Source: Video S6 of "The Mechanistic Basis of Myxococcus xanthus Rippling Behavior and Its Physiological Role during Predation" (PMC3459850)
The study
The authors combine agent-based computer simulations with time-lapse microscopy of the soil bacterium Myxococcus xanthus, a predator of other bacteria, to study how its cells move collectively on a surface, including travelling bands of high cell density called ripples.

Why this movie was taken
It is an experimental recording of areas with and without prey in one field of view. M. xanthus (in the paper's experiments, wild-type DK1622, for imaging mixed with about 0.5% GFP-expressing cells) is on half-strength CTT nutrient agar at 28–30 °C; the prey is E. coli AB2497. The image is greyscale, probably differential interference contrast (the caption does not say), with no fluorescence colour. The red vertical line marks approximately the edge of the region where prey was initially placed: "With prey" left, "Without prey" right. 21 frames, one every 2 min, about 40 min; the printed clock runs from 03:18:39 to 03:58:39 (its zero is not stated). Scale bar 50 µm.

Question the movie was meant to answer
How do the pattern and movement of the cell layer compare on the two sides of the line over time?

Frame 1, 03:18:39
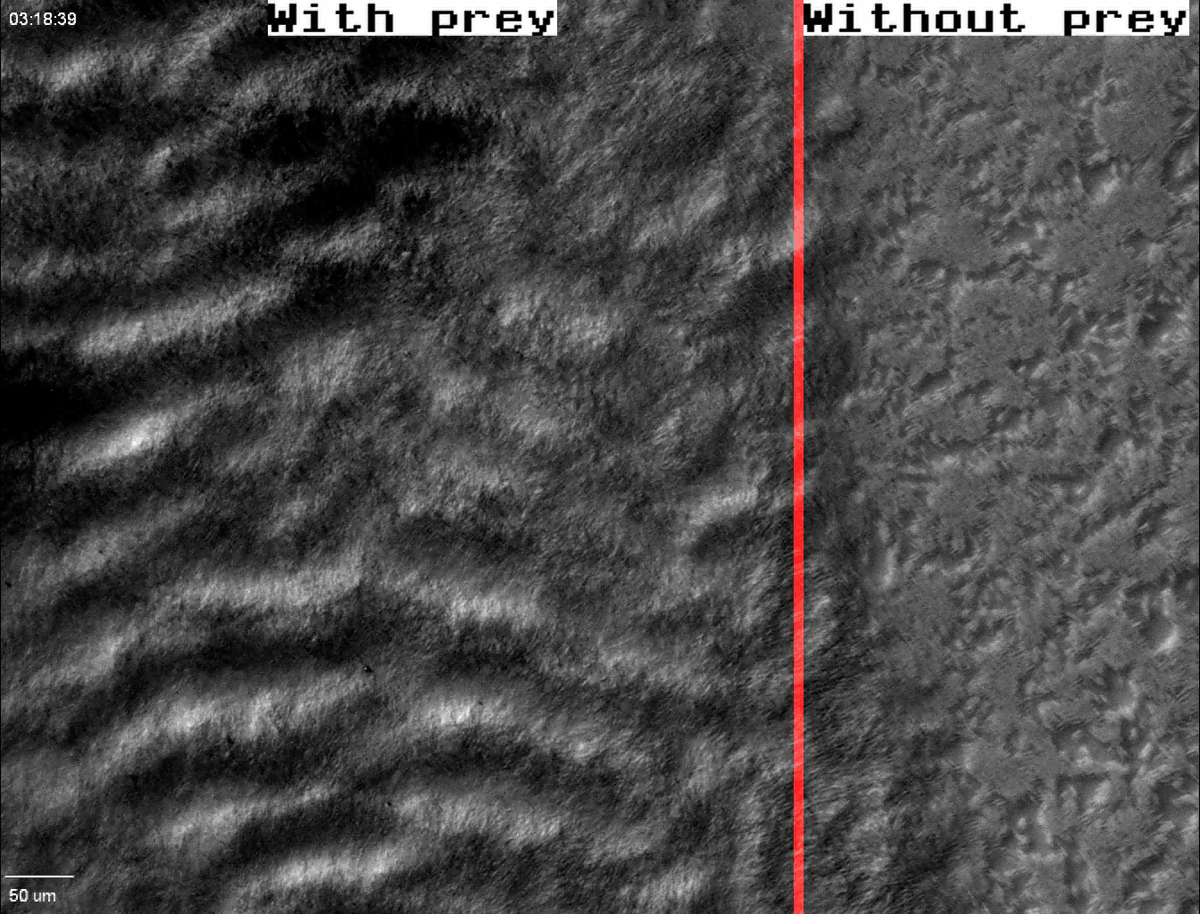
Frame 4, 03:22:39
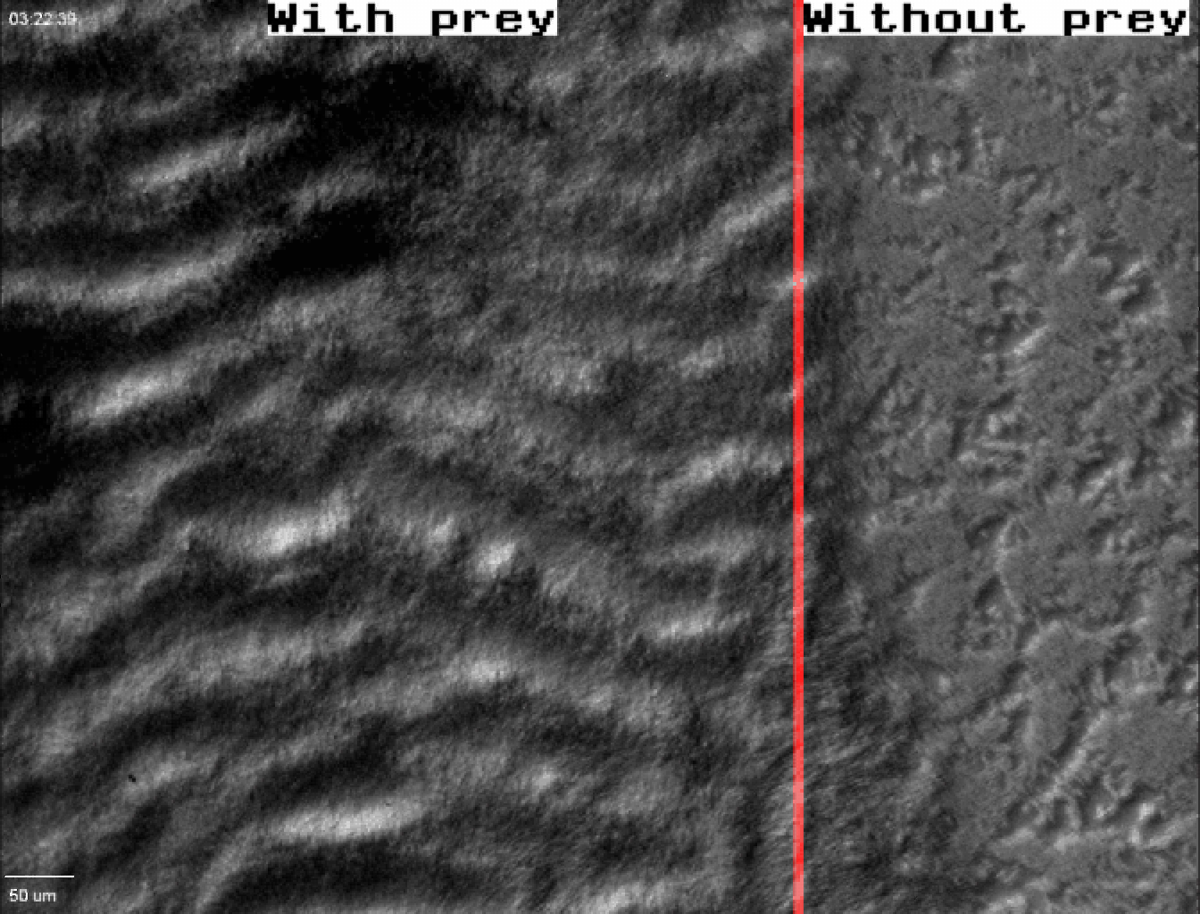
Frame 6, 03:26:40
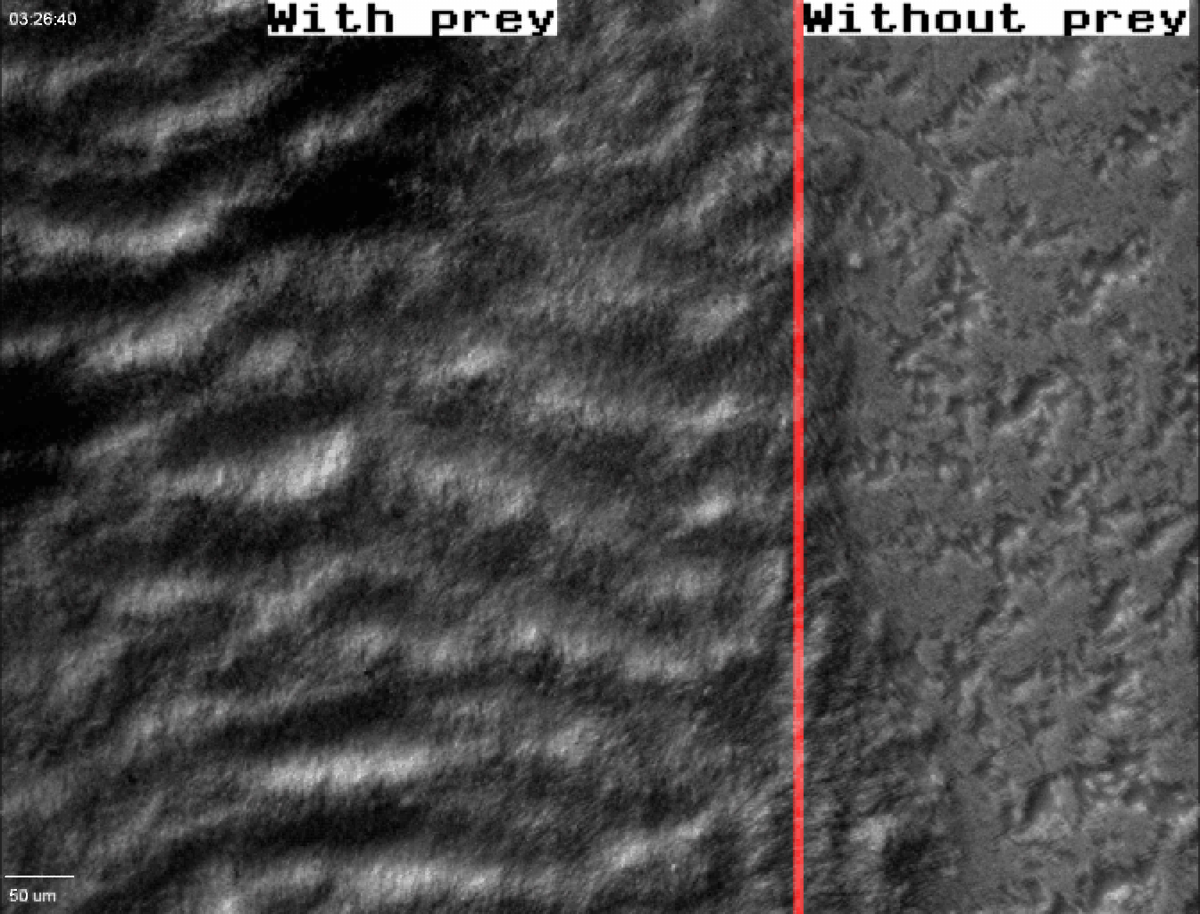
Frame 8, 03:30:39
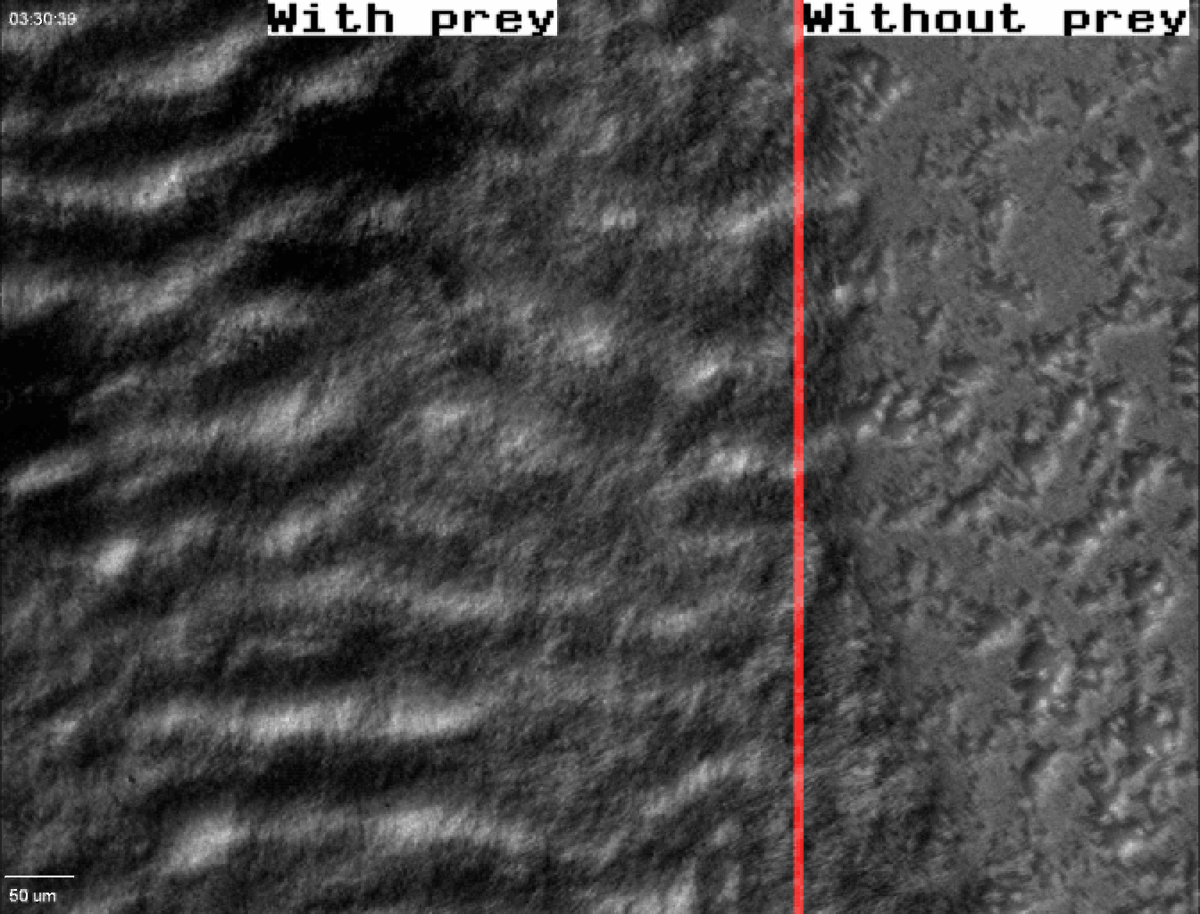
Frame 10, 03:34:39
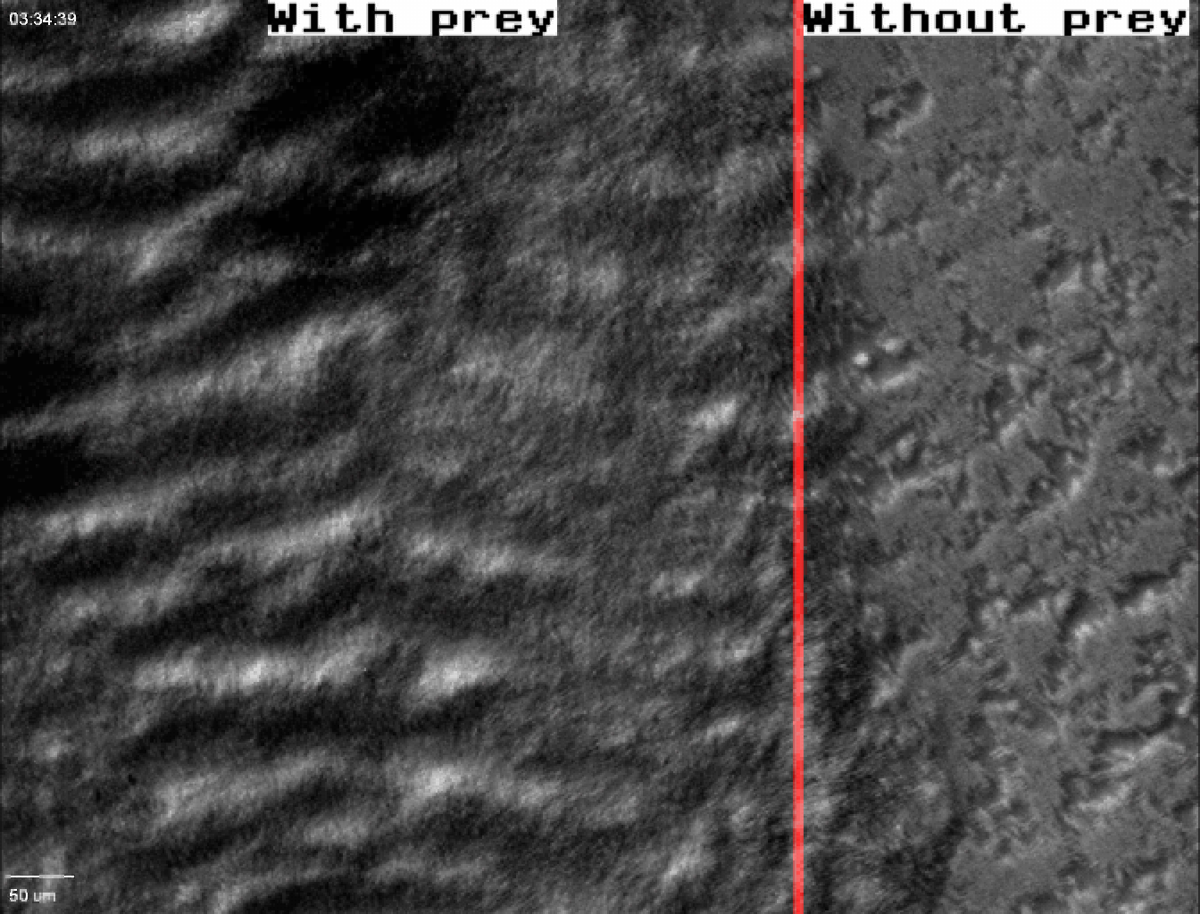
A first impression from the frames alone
The alternating crest pattern seems to creep along the prey edge, about 10 µm per cycle toward the lower edge. Seen: reading crest centres by eye in the close-ups, crests that return at the same phase come back slightly nearer the lower edge each time. One set stands out in frames 1-3, 8, 13 and 18, a second in frames 5, 10, 15 and 20, a third in frames 6, 11, 16-17 and 22, and the intense upper crest in frames 4, 9, 15 and 20. Each set shifts by roughly 25-35 µm in about 30 min, or about 1 µm/min (uncertainty several µm per reading). The notes called these positions the same. Over 40 min the shift approaches half a spacing, so a late crest can coincide with an early crest of the other set. Known: equal opposing trains give fixed crest positions, while trains of unequal frequency or speed give slowly moving ones. Inference: the two trains may be slightly unequal (roughly 1 µm/min either side of the mean of about 8), or the cell layer carries a slow net flow along the prey border. That would mean the reversing crowd is not purely shuttling in place. Stage or agar drift is the main alternative. Small dark specks stay put in the close-ups, but they could be dirt in the optics and so do not exclude it.

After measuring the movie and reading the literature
Bacterial wave grid creeps along prey edge
In one 40-minute movie of bacteria on prey, two opposing sets of waves move at similar speeds but are spaced differently, and the grid where they cross slides along the prey patch at about 1 micrometre per minute instead of standing still.

First, what is not shown: nothing here demonstrates that cells are carried along the prey. S6 has no labelled cells, and in S2 77 tracks gave a net velocity indistinguishable from zero (-0.22 µm/min, interval -0.56 to +0.11).

When Myxococcus covers its prey, cells gather into opposing trains of crests that collide. If the trains match, collisions recur in fixed places. The first reader suspected that those places creep toward the lower edge. They do. One cycle (10 min) apart, the pattern moves down in 16 of 16 frame pairs in each of three prey strips: 8.1-10.2 µm at left, less toward the border. The shift accumulates. The pairs overlap and cover about four cycles in one field.

The proposed cause needs correcting. Separating the directions at left, the downward train is tighter and more frequent (68 µm, 9.1 min) than the upward one (96 µm, 11.4 min), at similar speeds of 7.5 and 8.6 µm/min. The downward wavelength is shorter in 11 of 12 left tiles and 20 of 24 overall. Such trains have crossings drifting at 0.95 µm/min, agreeing with the direct shift. Stage drift or bulk flow would leave wavelengths equal and make the downward train faster; it is slower in 12 of 12 left tiles. The advected model loses in 22 of 24 tiles. Synthetic waves show that the method separates these cases and returns zero for balanced trains.

Evidence against a clean story: the drift vanishes or reverses in three tiles; in half of the right-hand tiles the downward train is the faster; two tiles there prefer advection; another method gave only 0.3-0.5 µm/min. Fixed marks are ambiguous at fine scale, so excluding stage drift rests mainly on the wave kinematics.

Both other experimental movies opened show weaker drift of one sign (S2, 61 of 63 fits; S3, 9 of 9), while six simulation tiles stay within 0.16 µm/min of zero. In neither experiment is the unequal-wavelength form clearly established. Why the trains differ is unknown.

The source paper uses S6 only to show that rippling needs prey and gives one wavelength. The nearest other paper opened measures wavelength from still frames without direction. What is left as new is the separate measurement of the two trains and the drift of their crossings in one movie. Key older papers could not be reached. It is a real, modest finding, and a caution to measure the two directions separately.

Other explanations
Tests needed: direct shift, separation of directions, synthetic controls and sample-fixed marks. The first three were run and support the claim; the last is weak.

Stage or agar drift (about 4%). Predicts equal wavelengths and a downward train about 1.9 µm/min faster; measured 1.1±0.5 slower in 12 left tiles. Border registration at coarse scale gives 0-4 px against up to 35-40 px for the ripples, but at finer scales its best peaks are +13/+14, -9/-10 and +1/+3 px at low correlation (0.10-0.27), and the coarse result for the dark patch (+15, -23, -7 px) is contaminated by waves. Specks drift 0.09-0.13 px per frame or less in magnitude, with noisy centroids, and may be in the optics. So fixed marks alone do not exclude it; the kinematics do most of the work.

Bulk flow of the cell layer (about 6%). Same kinematic evidence against; survives only if intrinsic speeds differ by about 3 µm/min in the opposite direction.

2 min sampling beat (about 2%). The cycle is close to five frames, 16 of 16 start frames agree, and balanced synthetic waves give 0.00.

Deforming crest pattern, with no steady pair of trains (about 8%; also a likely contributor in the right half): drift falls toward the border and vanishes in some tiles.

Unequal train speeds, the first reader's version: counted within the advected case; the sign is wrong in 12 of 12 left tiles, though the downward train is faster in 6 of 12 right tiles.

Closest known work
Nearest opened: PMC3459850 (source, passages): opposing crests, reversal at collisions in 75% of tracked reversals, one wavelength, rippling as retention on prey with unbiased diffusion in the simulation. Left as new: the two directions measured separately and the drift of their crossings in S6. PMC8468851 (opened, passages): ripple wavelength from spatial Fourier transforms of single frames, which do not separate directions. PMC8570273 (opened, passages): mutant ripples differ in speed and wavelength, described qualitatively. PMC2579389 (from memory) was not in the open collection. Older ripple experiments and counter-propagating-wave theory were not found in ten searches, so the novelty check is incomplete.

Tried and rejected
Registration of the no-prey side (wrong peaks). Fine-scale border, dark-patch and speck registration (low correlation or ambiguous). Fine static texture on the prey side stays within 1 px (r 0.10-0.27) but may be camera or optics. Half-plane phase gradients (same sign, 0.3-0.5 µm/min, unvalidated). GFP tracks in S2 (net velocity not different from zero; 71 of 77 tracks in the upper half). S2 has brightness resets every 20 frames, so fits stayed within blocks. The advected model lost in 22 of 24 S6 tiles.

